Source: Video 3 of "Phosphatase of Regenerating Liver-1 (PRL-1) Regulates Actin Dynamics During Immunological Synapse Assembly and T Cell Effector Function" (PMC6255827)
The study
The authors examine PRL-1, a small dual-specificity phosphatase, in human CD4 T cells: where it goes when a T cell forms an immunological synapse (the contact with an antigen-presenting cell), and whether it matters for T cell activation.

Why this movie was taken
To image PRL-1 and the T cell receptor subunit CD3ζ together at the contact with high spatial and temporal resolution. A living Jurkat cell (human CD4 T cell line) sits on glass coated with ICAM1-Fc, anti-CD3ε and anti-CD28, which stands in for the antigen-presenting cell. It expresses CD3ζ-mCherry (red) and GFP-PRL-1 (green). TIRF microscopy, penetration depth 150 nm, so only signal close to the glass is seen. Left panel: CD3ζ-mCherry, in grey. Middle: GFP-PRL-1, in grey. Right: merge. The clock (min:s) runs from 00:00 to 04:00 over 121 frames, about 2 s per frame; the legend says 1 s. Scale bar 10 µm.

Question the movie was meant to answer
How are PRL-1 and CD3ζ distributed at the contact surface over time, and how do their positions relate to each other?

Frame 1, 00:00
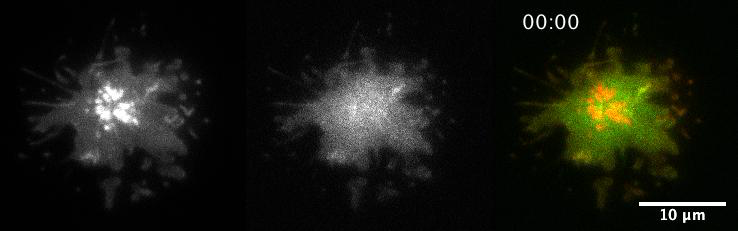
This Jurkat T cell has already spread on the activating glass and gathered much of its CD3ζ at the middle of the contact, so the movie opens on an established synapse rather than on first touch. Anti-CD3ε engages the T cell receptor complex, anti-CD28 supplies costimulation and ICAM1 holds the cell through LFA-1. In such contacts, triggered receptors are known to form microclusters that actin flow and dynein carry inward, while endosomes deliver and retrieve receptor near the centre. PRL-1 is a phosphatase that a C-terminal prenyl group and basic residues anchor to the plasma membrane and endosomes; whether it follows the receptor is what the experiment probes.

CD3ζ-mCherry forms a broken cluster of bright patches about 4–5 µm across, over a dimmer pool in the surrounding membrane. The patches could be surface receptor, vesicles docked just beneath it, or both. GFP-PRL-1 instead spreads through the whole footprint, somewhat richer toward the middle, without matching the CD3ζ patches. Both proteins mark a short streak beside the cluster, probably a membrane fold or tubule, as well as the lobed margin and thin peripheral processes, which fits shared plasma membrane. One frame cannot tell whether the edge is advancing or retracting.

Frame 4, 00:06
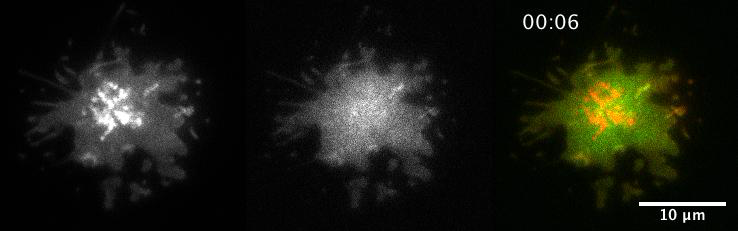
The central CD3ζ pool is being reshaped within seconds, which suggests that much of it sits on mobile endosomes or tubules just under the membrane. The clumps on one side open progressively into a loop about 3 µm wide, the wedge opposite briefly forks and then loses one prong, and by 00:06 an arm 1–2 µm long reaches outward from the cluster, where a separate patch lay two seconds earlier. Surface TCR microclusters in other synapse studies usually drift inward at about 0.1 µm/s or less, so these outward, micrometre-scale changes fit vesicles pulled along microtubules better. Some could instead be membrane compartments entering or leaving the TIRF layer.

PRL-1 shows no matching loop or arm and stays spread through the contact, so it is not visibly travelling with this CD3ζ pool. The streak carrying both proteins persists in place. The spread margin barely changes, so the reorganisation is internal rather than driven by further spreading.

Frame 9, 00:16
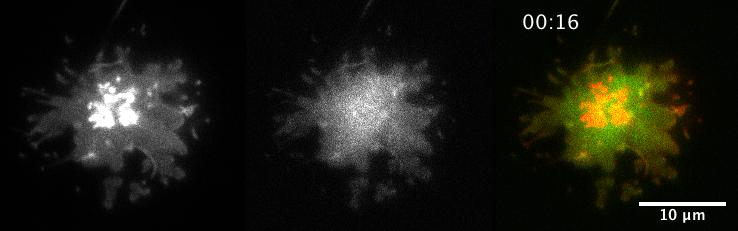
The CD3ζ compartment at the centre is now condensing: the outward arm shortens between 00:08 and 00:10, and by 00:14 the branching clumps have thickened into two lobes about 2–3 µm wide beneath a bridging band, with small puncta still separating at one end. An arm that extends and withdraws within seconds fits a tubulating endosomal pool better than receptor in steady inward flow. The brightening could be vesicles clustering or moving closer to the glass, so it need not mean new receptor delivery to the surface.

PRL-1 remains broadly enriched across the middle with no clear copy of the lobes, so the overlap there is still mostly regional.

The streak carrying both proteins shortens rather than vanishing: after 00:12 its CD3ζ breaks into small spots, while its PRL-1 draws together by 00:16 into a compact spot at the inner end of the old streak, beside the marginal notch. A second small PRL-1 patch with CD3ζ brightens at another notch from 00:06 and fades after 00:18; from it a thin curved CD3ζ-bearing strand, roughly 3–4 µm long, runs along the margin. Both look like folds or tubules of membrane at the cell edge. The overall footprint holds steady.

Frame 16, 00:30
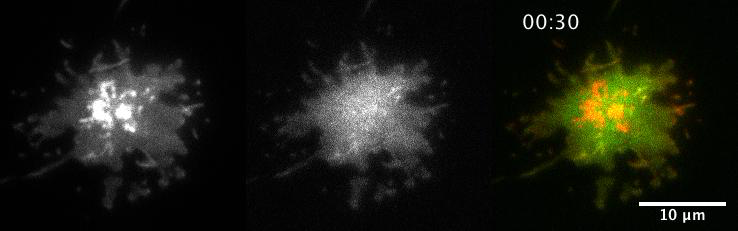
PRL-1 now resolves into discrete spots, suggesting that some of it occupies vesicles, tubules or small membrane folds near the glass as well as the flat plasma membrane. From 00:18 to 00:28, GFP-PRL-1 is bright in two small areas flanking the central CD3ζ cluster. One is the spot left by the streak beside the marginal notch, strongest at 00:20; the other, on the opposite flank, is strongest at 00:26. Both coincide with weak CD3ζ puncta, and the second lies where a thin CD3ζ tail appears at 00:24, then fades. So the two proteins probably share some peripheral compartments, while the brightest CD3ζ patches still lack PRL-1 counterparts.

The CD3ζ pool opens up again: its lobes fray into short arms, and by 00:30 one lobe has shed a piece and a loop about 1 µm wide has formed. This supports continual endosomal tubulation and separation over lasting condensation.

A process about 5 µm long and carrying both proteins becomes visible at the margin between 00:20 and 00:26. Its shaft brightens along its length within a few seconds instead of extending steadily from the base, so it probably settled onto the glass.

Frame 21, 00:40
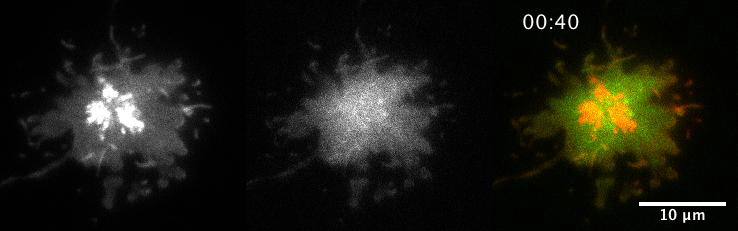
The central CD3ζ compartments are merging again. The loop breaks into many small clumps by 00:32, and from 00:34 these gather into three compact lobes. One lobe takes in a neighbouring patch and widens from under 2 µm to about 3 µm by 00:38. At that moment a row of CD3ζ puncta reaches a few micrometres outward from the cluster, and most of it is gone 2 s later. This cycle of fragmenting, clustering and brief tubule-like extension fits endosomes tethering or fusing near the centrosome and moving along microtubules, though movement in depth could mimic merging.

PRL-1 does not follow the merger: it stays diffuse where the lobes brighten. Its spots flanking the cluster shift and weaken, becoming indistinct by 00:40, as the faint CD3ζ puncta there also fade. That supports a small shared, mobile vesicle population, separate from the main CD3ζ pool.

Thin CD3ζ strands become clearer below the cluster, possibly tubules or membrane folds, while the spread margin largely holds.

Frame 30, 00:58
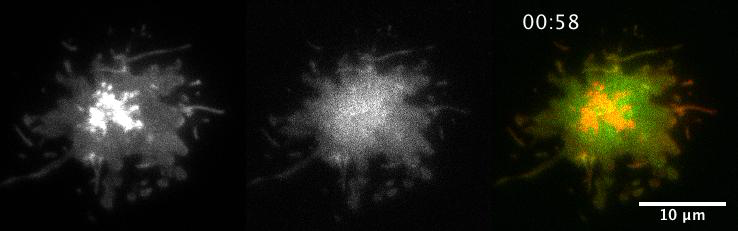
The central CD3ζ pool goes through another join, split and rejoin cycle. Its three lobes link into an arch by 00:44, separate by 00:48 while small pieces and outward arms appear, break up further by 00:52, then reconnect by 00:56–00:58 into one branched mass. The pool changes shape but stays central, as expected if endosomes near the centrosome keep tubulating and re-tethering; movement in depth may contribute.

PRL-1 still does not copy these lobes. It does brighten faintly along a short CD3ζ-bearing streak beside the cluster, around 00:46 and 00:56, again suggesting a small shared compartment.

At the margin, a thin process carrying both proteins lengthens by about 5 µm at a fairly steady 0.3 µm/s, and another on an adjacent side grows by 1–2 µm. That pace suits a filopodium driven by actin polymerisation better than sudden settling onto the glass. A neighbouring process fades meanwhile, so the edge is remodelling its protrusions without widening the main footprint.

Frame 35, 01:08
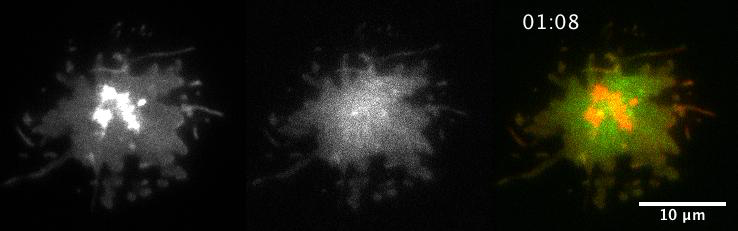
The central CD3ζ pool condenses again and then releases a compartment outward. Its fine side arms withdraw by 01:02 as one lobe dims and frays; that lobe refills by 01:04, and the pool tightens into rounded lobes joined in an arch. By 01:06 a body about 0.7 µm across lies against one limb, and at 01:08 a similar one sits detached some 1.5 µm farther out. If it is the same compartment, it moved at about 0.8 µm/s, typical of microtubule motor transport and too fast for receptor carried by actin flow.

Away from the cluster, a CD3ζ punctum brightens almost in place at 01:00, dims by 01:04 and is gone by 01:06. This is probably a vesicle pausing near the membrane; without a visible spreading flash, fusion cannot be told from departure in depth.

PRL-1 does not visibly mark either CD3ζ body. Its one clear spot lies beside the marginal notch, where the two-protein streak and spot lay in the first half minute, and it stays there through 01:08. That edge site seems to gather PRL-1 repeatedly, probably as a membrane fold or tubule, while the released endosome-like bodies carry too little to see. The footprint holds.

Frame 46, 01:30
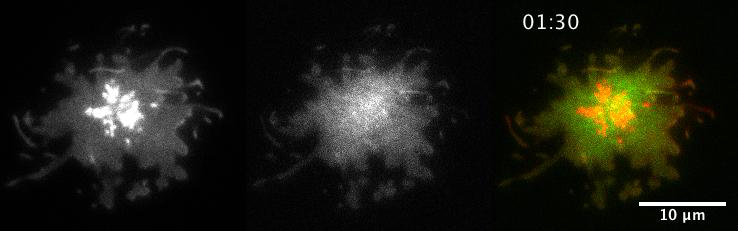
The central CD3ζ compartments go through another round of fragmentation and clustering. The arch comes apart by 01:12 and one end breaks into puncta, the other limb splits into small clumps by 01:20, and these re-gather into three lobes that extend short arms by 01:30. Isolated CD3ζ puncta lie outside the cluster, one staying within under 1 µm from 01:20 to 01:30, probably a tethered vesicle. It carries no visible PRL-1.

PRL-1 brightens again beside the marginal notch: a spot at 01:20, drawn into a streak by 01:22–01:26, then fading. Weak CD3ζ follows the same shape. This is within about 1 µm of the spot that was brightest at 00:20, so one edge structure, probably a membrane fold or shared tubule relatively rich in PRL-1, seems to be forming or touching down repeatedly. PRL-1 shows no matching preference among the central lobes.

The long process lengthening earlier is gone by 01:12, too fast for ordinary retraction, so it probably lifted off the glass. A new one grows to about 5 µm and curves, consistent with a filopodium.

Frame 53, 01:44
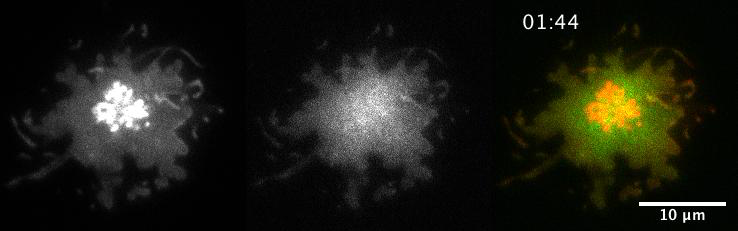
The central CD3ζ pool gathers its scattered pieces back in, repeating the fragment-and-rejoin cycle. The outward arm breaks into a row of beads by 01:32, and its outermost bead stays put until 01:34, then gives way to a faint haze. That could be fusion with the membrane or a vesicle moving out of the evanescent field, and 2 s sampling cannot separate them. A punctum on another side seems to approach the cluster by about 1 µm over 4 s, faster than typical actin-borne receptor and consistent with vesicle transport. By 01:40–01:44 the lobes have joined into a rosette, one lobe opening into a ring with a gap just under 1 µm wide. Bending tubules or clustered endosomes could produce this.

PRL-1 shows no rosette or ring and keeps its broad central enrichment, so the CD3ζ rearrangement does not visibly carry it along. Beside the cluster, a CD3ζ punctum lengthens into a streak from 01:40 to 01:44, with weak PRL-1 signal there, probably another shared tubule or membrane fold.

One curved marginal process lengthens while the main footprint holds.

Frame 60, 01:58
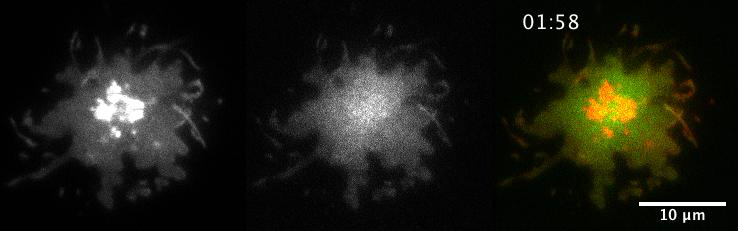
The central CD3ζ pool goes through another disperse-and-regather cycle, as expected of endosomes cycling near the centrosome. The ring is lost by 01:46, beads scatter on one side, and an arm reaches about 2 µm outward by 01:48. By 01:52 the arm is gone and the pool has compacted. One lobe then frays into puncta and refills by 01:58, when the pool surrounds a small gap. A CD3ζ punctum appears 2–3 µm outside the cluster at 01:56, then dims within 2 s while shifting about 0.6 µm farther outward. That movement, roughly 0.3 µm/s, suits a vesicle passing through the evanescent field on a track better than fusion on the spot. PRL-1 forms no visible lobe, arm or punctum to match.

The streak beside the cluster lengthens from about 3 to 4–5 µm and slides outward across a marginal notch by 01:52, carrying both proteins. Because it crosses beyond the footprint, I now favour a surface process or fold over the shared tubule suggested at 01:44.

Elsewhere a small marginal area loses both signals while two thin processes appear, probably local retraction or lift-off with new filopodia or retraction fibres.

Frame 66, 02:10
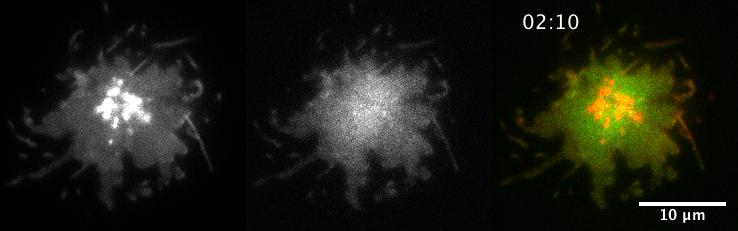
The central CD3ζ pool loosens again, and this round shows how an arm is made and lost. A thin tip at 02:00 grows to about 1.5 µm by 02:04 as the cluster parts into two halves. The arm thickens at its base by 02:06, breaks into beads by 02:08 and is drawn in or lost by 02:10, leaving smaller clumps. Meanwhile the opposite half pushes out a short limb whose tip starts to pinch off. This fits endosomal tubules extending and fragmenting, though depth movement may contribute. PRL-1 stays a broad central haze and forms no arm.

The outward-moving CD3ζ punctum broadens into haze by 02:00, apparently another 0.5 µm farther out, and vanishes by 02:02. Its summed signal falls at every frame and its position keeps shifting, so departure from the evanescent field is more likely than fusion in place, which would leave a patch spreading about a fixed point.

The process crossing the marginal notch straightens and lengthens to about 7 µm at a steady 0.2 µm/s or so, carrying both proteins. That supports a surface process, probably a growing filopodium. A diffuse CD3ζ patch near another margin also shows some PRL-1, probably a fold or closer membrane. The main footprint holds.

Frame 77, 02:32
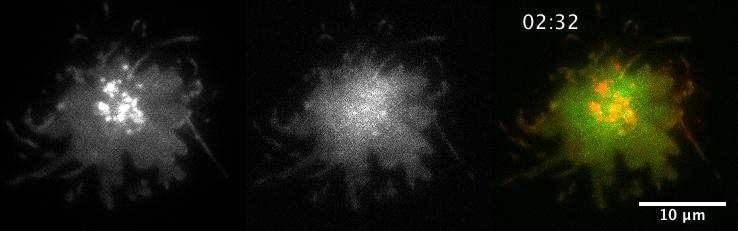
PRL-1 settles on one CD3ζ compartment outside the central pool. A CD3ζ punctum about 1 µm from the pool stays put throughout, and PRL-1 forms a spot on it in nearly every frame from 02:12 to 02:32. Other CD3ζ bodies just as bright show no such spot, so bleed-through or closeness to the glass is unlikely to explain it. This is probably a tethered endosome carrying both proteins, as expected if PRL-1 travels in the recycling endosomes that bring receptor to the synapse (PMC7177812). Elsewhere PRL-1 remains a broad central enrichment without matching islands.

The central CD3ζ pool meanwhile sheds bodies outward while dividing into smaller islands. One tip detaches by 02:14, stays about 1 µm outside until 02:22, then dims. On the other half, a bead separates by 02:20, becomes a doublet by 02:28 and ends about 1 µm farther out by 02:30. Its roughly 0.1 µm/s is not much faster than surface receptor clusters, though in Jurkat cells most of those move inward (PMC12936205), so intermittent motor transport or a beading tubule remains likely. Meanwhile one half thickens around 02:18–02:24, then opens into clumps by 02:32.

The surface process across the marginal notch swings outward and reaches about 8–9 µm; its PRL-1 signal weakens while the footprint holds.

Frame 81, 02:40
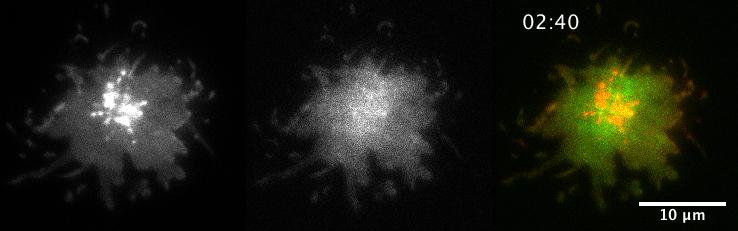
The central CD3ζ pool is now sending out beaded arms in several directions, so its islands look less like separate bodies and more like a tubule-vesicle network. On one side, a limb reaches a faint pre-existing punctum by 02:34, breaks to leave a bright bead there at 02:36, reconnects by 02:38 and separates again by 02:40, with another punctum about 1.3 µm farther out. This repeated return to one spot suggests a tethering site or a microtubule track. On the opposite side, the outlying punctum that shares PRL-1 stays nearly in place while beads line up between it and the nearest lobe. A third island frays, then forms a row of beads, and a tapered arm of about 1 µm emerges by 02:40. Surface receptor carried by actin flow would not readily do this.

PRL-1 forms none of these arms. Its spot on the outlying punctum lasts until about 02:36 and is weak by 02:40, and elsewhere it stays a broad central haze.

The long surface process at the marginal notch fades almost completely between 02:36 and 02:40, as does another thin process. Loss along its length with little shortening suggests lift-off rather than retraction. The main footprint holds.

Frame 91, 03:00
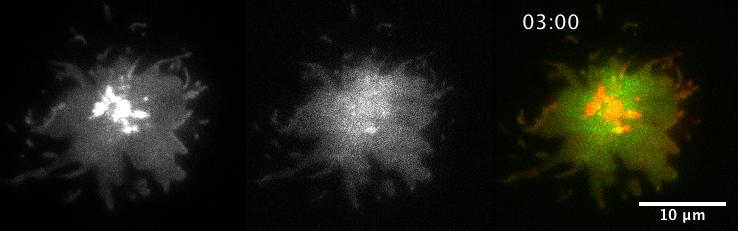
PRL-1 now shares a compartment at the edge of the central CD3ζ pool, the clearest overlap there so far. The beaded arms are mostly drawn in or lost by 02:44–02:46, and the pool parts into a cluster of small bodies and a denser mass. From 02:50 a short limb grows off the mass, and by 02:56 its end is a nearly separate body 1–2 µm across. A PRL-1 spot appears on this limb by 02:54 and strengthens into a compact spot on the body by 03:00. The brighter CD3ζ islands show no such spot, so signal bleed-through or general closeness to the glass is an unlikely cause. PRL-1 probably occupies a subset of CD3ζ-bearing endosomes, or a vesicle docked against one. The spot lies within about 0.5 µm of the earlier tethered punctum, so it may be the same compartment, merged with the pool in between, or another held at the same site.

Meanwhile the two halves rejoin by 03:00, with a new side arm about 2 µm long, continuing the tubulate-and-regather cycle. A thin process carrying both proteins becomes clear at the margin, probably a filopodium or settled membrane; the main footprint holds.

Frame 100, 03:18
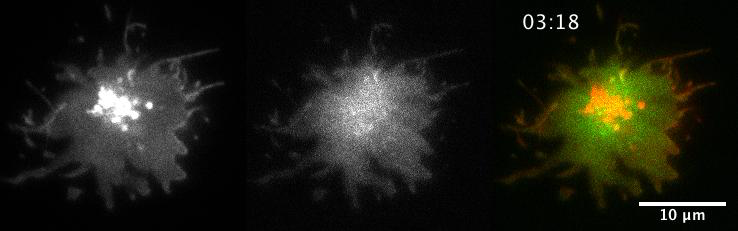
The compartment shared by PRL-1 and CD3ζ persists. Its PRL-1 spot weakens between 03:04 and 03:10 but stays within about 0.2 µm of a CD3ζ body, then recovers by 03:12, and the two drift together by about 0.5 µm. Staying paired while moving makes one endosome carrying both proteins more likely than a brief contact between two, although vesicles docked together could look the same at this resolution.

The CD3ζ pool continues its endosome-like cycle. A limb lengthens from 03:04, buds a bead at its tip by 03:12, and retains only a thin spike by 03:16. On the opposite side, a round body about 0.8 µm across sits just outside the pool by 03:16, then shifts outward about 0.4 µm by 03:18, at odds with inward actin flow. It carries no visible PRL-1. PRL-1 also becomes clearer in a short streak near the margin with weak CD3ζ, probably a tubule or fold.

A marginal process carrying both proteins lengthens at roughly 0.2 µm/s, as expected of a filopodium. A previously isolated curved segment becomes linked toward the cell from 03:12, probably as its shaft settles onto the glass. The main footprint holds.

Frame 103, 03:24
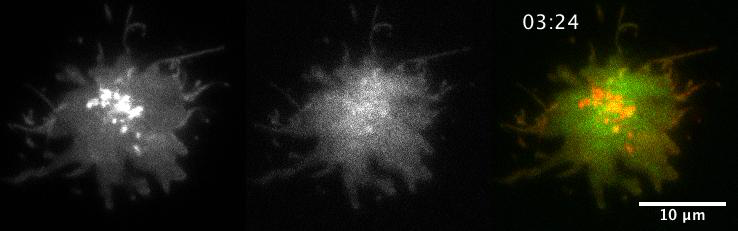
The central CD3ζ pool now strings compartments outward along one side, and the nearest of them is the one that carries PRL-1. Now a separate bead about 1 µm from the pool, it barely moves from 03:18 to 03:24 and keeps a compact PRL-1 spot that is stronger than at any time since 03:02. The brighter CD3ζ clumps lack matching spots. So PRL-1 has stayed with one CD3ζ compartment for about half a minute, from within the pool's limb to an isolated bead, which strengthens the case for a small subset of endosomes holding both, here probably one tethered near the membrane.

Beyond it, a CD3ζ punctum appears at 03:20 and stays put. An elongated one appears farther out at 03:22, and a similar body lies about 1.5 µm closer in at 03:24, near an earlier faint spot. If it is the same vesicle, it ran inward at roughly 0.8 µm/s, as expected of dynein-driven transport. The round body shed earlier moves about 0.7 µm outward by 03:22, dims and is gone by 03:24, through fusion or departure in depth. Neither shows clear PRL-1.

The pool itself opens into clumps, condenses, then frays again, while the footprint holds.

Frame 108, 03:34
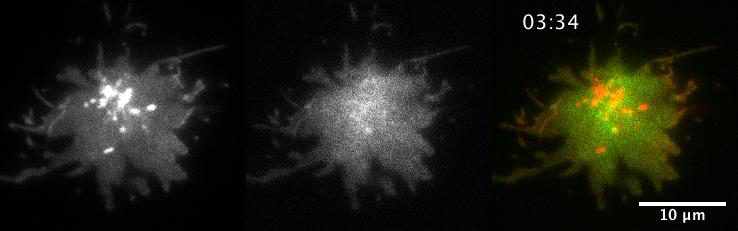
The central CD3ζ pool sheds and exchanges compartments along one flank, and thins as it does so. A tip extends by 03:26 and becomes a separate bead by 03:28. The bead brightens, joins a neighbouring lobe by 03:32 as an elongated body about 1.5 µm long, then splits again into two bodies about 2 µm apart by 03:34. Rapid contact or partial fusion followed by fission fits endosomes better than surface receptor clusters. The bright pool covers less area than ten seconds before while CD3ζ in the surrounding membrane keeps its level, so endosomes are probably dispersing or leaving the evanescent field; bleaching would dim both.

The elongated body seen earlier moves about 1 µm inward by 03:26 and is gone by 03:28, supporting dynein-like transport before it leaves the evanescent field or fuses. Another appears away from the pool at 03:30, brightens in place, then stretches and shifts sideways by nearly 1 µm, perhaps switching from tethering to motor transport. It shows no clear PRL-1.

The bead sharing PRL-1 stays put. Its CD3ζ dims around 03:30 and recovers, and its PRL-1 dips at 03:28 but is visible in every frame, supporting a tethered shared compartment.

The curved process loses its visible shaft while its tip remains, probably by lift-off; the footprint holds.

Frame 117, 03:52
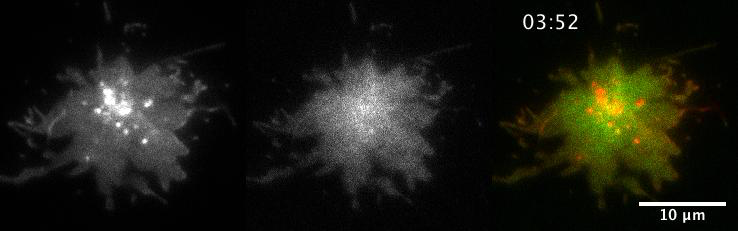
The central CD3ζ pool breaks into its most beaded state so far, then regathers, which fits clustered endosomes that separate and re-tether rather than a fused mass. Its lobes fray and dim by 03:40. By 03:44, a dozen or so beads surround a hazy middle about 4 µm across, and they compact into two joined lobes by 03:52. The bright pool is at its smallest so far around 03:36, while CD3ζ in the surrounding membrane is unchanged. Meanwhile a body leaves the pool's edge after 03:44 and moves outward by about 0.7 µm in 8 s, again against the expected inward actin flow.

The bright elongated CD3ζ body away from the pool disappears at 03:36, but a bright body lies about 1.6 µm away at 03:38, dims by 03:40 and fades by 03:48. It is probably the same vesicle, which left the evanescent field and returned, at about 0.4 µm/s on average.

The bead sharing PRL-1 hardly moves and keeps its PRL-1 spot throughout, somewhat weaker after 03:42, supporting a tethered shared compartment. PRL-1 otherwise remains broadly central.

One marginal process fades as another emerges with clear CD3ζ but little PRL-1, perhaps because PRL-1 signal is near noise. The footprint holds.

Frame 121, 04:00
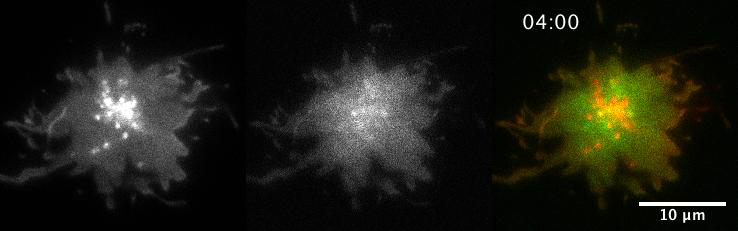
Transport now runs both ways around the central CD3ζ pool, as expected if motors of both polarities carry endosomes along microtubules. One bead approaches the pool by about 1.7 µm between 03:54 and 04:00, roughly 0.3 µm/s and probably dynein-driven. Another jumps outward about 1 µm by 03:54, pauses, dims and recovers; it is gone by 04:00, with a faint spot about 2 µm farther out that may be the same vesicle. Its recovery shows that dimming alone need not mean fusion. On another flank, puncta appear in succession and by 04:00 line up toward the pool, perhaps on one track. The pool links into a band by 03:56, loosens, then condenses, one limb fraying.

The tethered bead shifts about 0.5 µm outward from 03:52 and still carries PRL-1, fainter by 04:00. The two have therefore stayed together for about a minute, too long for a chance crossing.

The movie thus ends with PRL-1 broadly enriched at the centre and only a minority of CD3ζ compartments visibly carrying it. The central CD3ζ pool is about a third smaller in area than in the first two minutes, and the footprint has slowly widened by roughly 15–25% since the start, mainly as lobes filled in notches along one side. What PRL-1 does there, this movie cannot say.

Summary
This Jurkat T cell maintains an established synapse while the CD3ζ compartments at its centre are continually rebuilt. CD3ζ begins as a patchy central cluster (00:00) and then cycles through arms, loops, islands and beads that regather, for example arch and rejoining at 00:44–00:58, ring and scatter at 01:44–01:52, and about a dozen beads compacting at 03:44–03:52. The bright pool shrinks by about a third in area between the first two minutes and the last half minute, while CD3ζ in the surrounding membrane keeps its level, so endosomes have probably dispersed or moved out of the evanescent field. Some bodies move outward, and the fastest apparent runs reach about 0.8 µm/s (01:06–01:08, 03:22–03:24). This fits endosomes carried on microtubules near the centrosome better than surface receptor, which in Jurkat cells drifts mostly inward at about 0.05 µm/s (PMC12936205). Neither microtubules nor centrosome is labelled, and movement in depth may contribute. PRL-1 stays spread through the contact membrane, richest at the centre. The footprint slowly widens by roughly 15–25% as lobes fill marginal notches. Thin processes carrying both proteins grow at 0.2–0.3 µm/s, probably as filopodia, or vanish within seconds, probably by lifting off.

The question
The movie answers this partly. CD3ζ concentrates in a mobile central cluster, whereas PRL-1 covers the footprint with broad enrichment centred within about 1 µm of that cluster (00:00, 00:58, 01:58); a second cell of the same study shows the same arrangement. PRL-1 follows the shifting CD3ζ lobes only very weakly. A minority of compartments clearly carry both: puncta flanking the cluster (00:18–00:28), a stationary punctum (02:12–02:36), and a body that leaves the pool as a bead and keeps PRL-1 from 02:54 to 04:00. Equally bright CD3ζ bodies carry none, which argues against bleed-through. Moving together favours one shared vesicle, though close neighbours cannot be excluded at this resolution. Two central PRL-1 points that never move are probably imaging artefacts and are not counted. One cell, already spread, cannot show how the pattern arises or PRL-1's function.

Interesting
1. CD3ζ bodies leave the central pool outward as well as approaching it (01:08, 03:16–03:22, 03:54). Receptor-bearing endosomes could be exported by kinesin and returned by dynein; CD3ζ vesicles heading for the centrosome are known in Jurkat cells (PMC4838898). I am fairly confident of the outward displacement, less of the mechanism. Labelled microtubules, faster imaging, and nocodazole or dynein inhibition would test it.

2. PRL-1 stays with one CD3ζ compartment for about a minute while most others lack it. PRL-1 is known in recycling endosomes that carry receptor (PMC7177812), yet its membrane pool is fed mainly by fast diffusion from the cytosol (PMC7793866), so a lasting spot suggests a compartment type that retains it. Confidence is moderate. Rab5, Rab11 or Rab4 markers, brighter PRL-1, a prenylation mutant and a GFP-only control would help.

3. Some CD3ζ puncta end in haze (01:34, 02:00), which could suggest receptor delivery to the membrane. Confidence is low: the one at 02:00 kept moving outward as it faded, and another dimmed and recovered near 04:00. A pH-sensitive tag on the extracellular side of a TCR subunit would separate fusion from movement in depth.

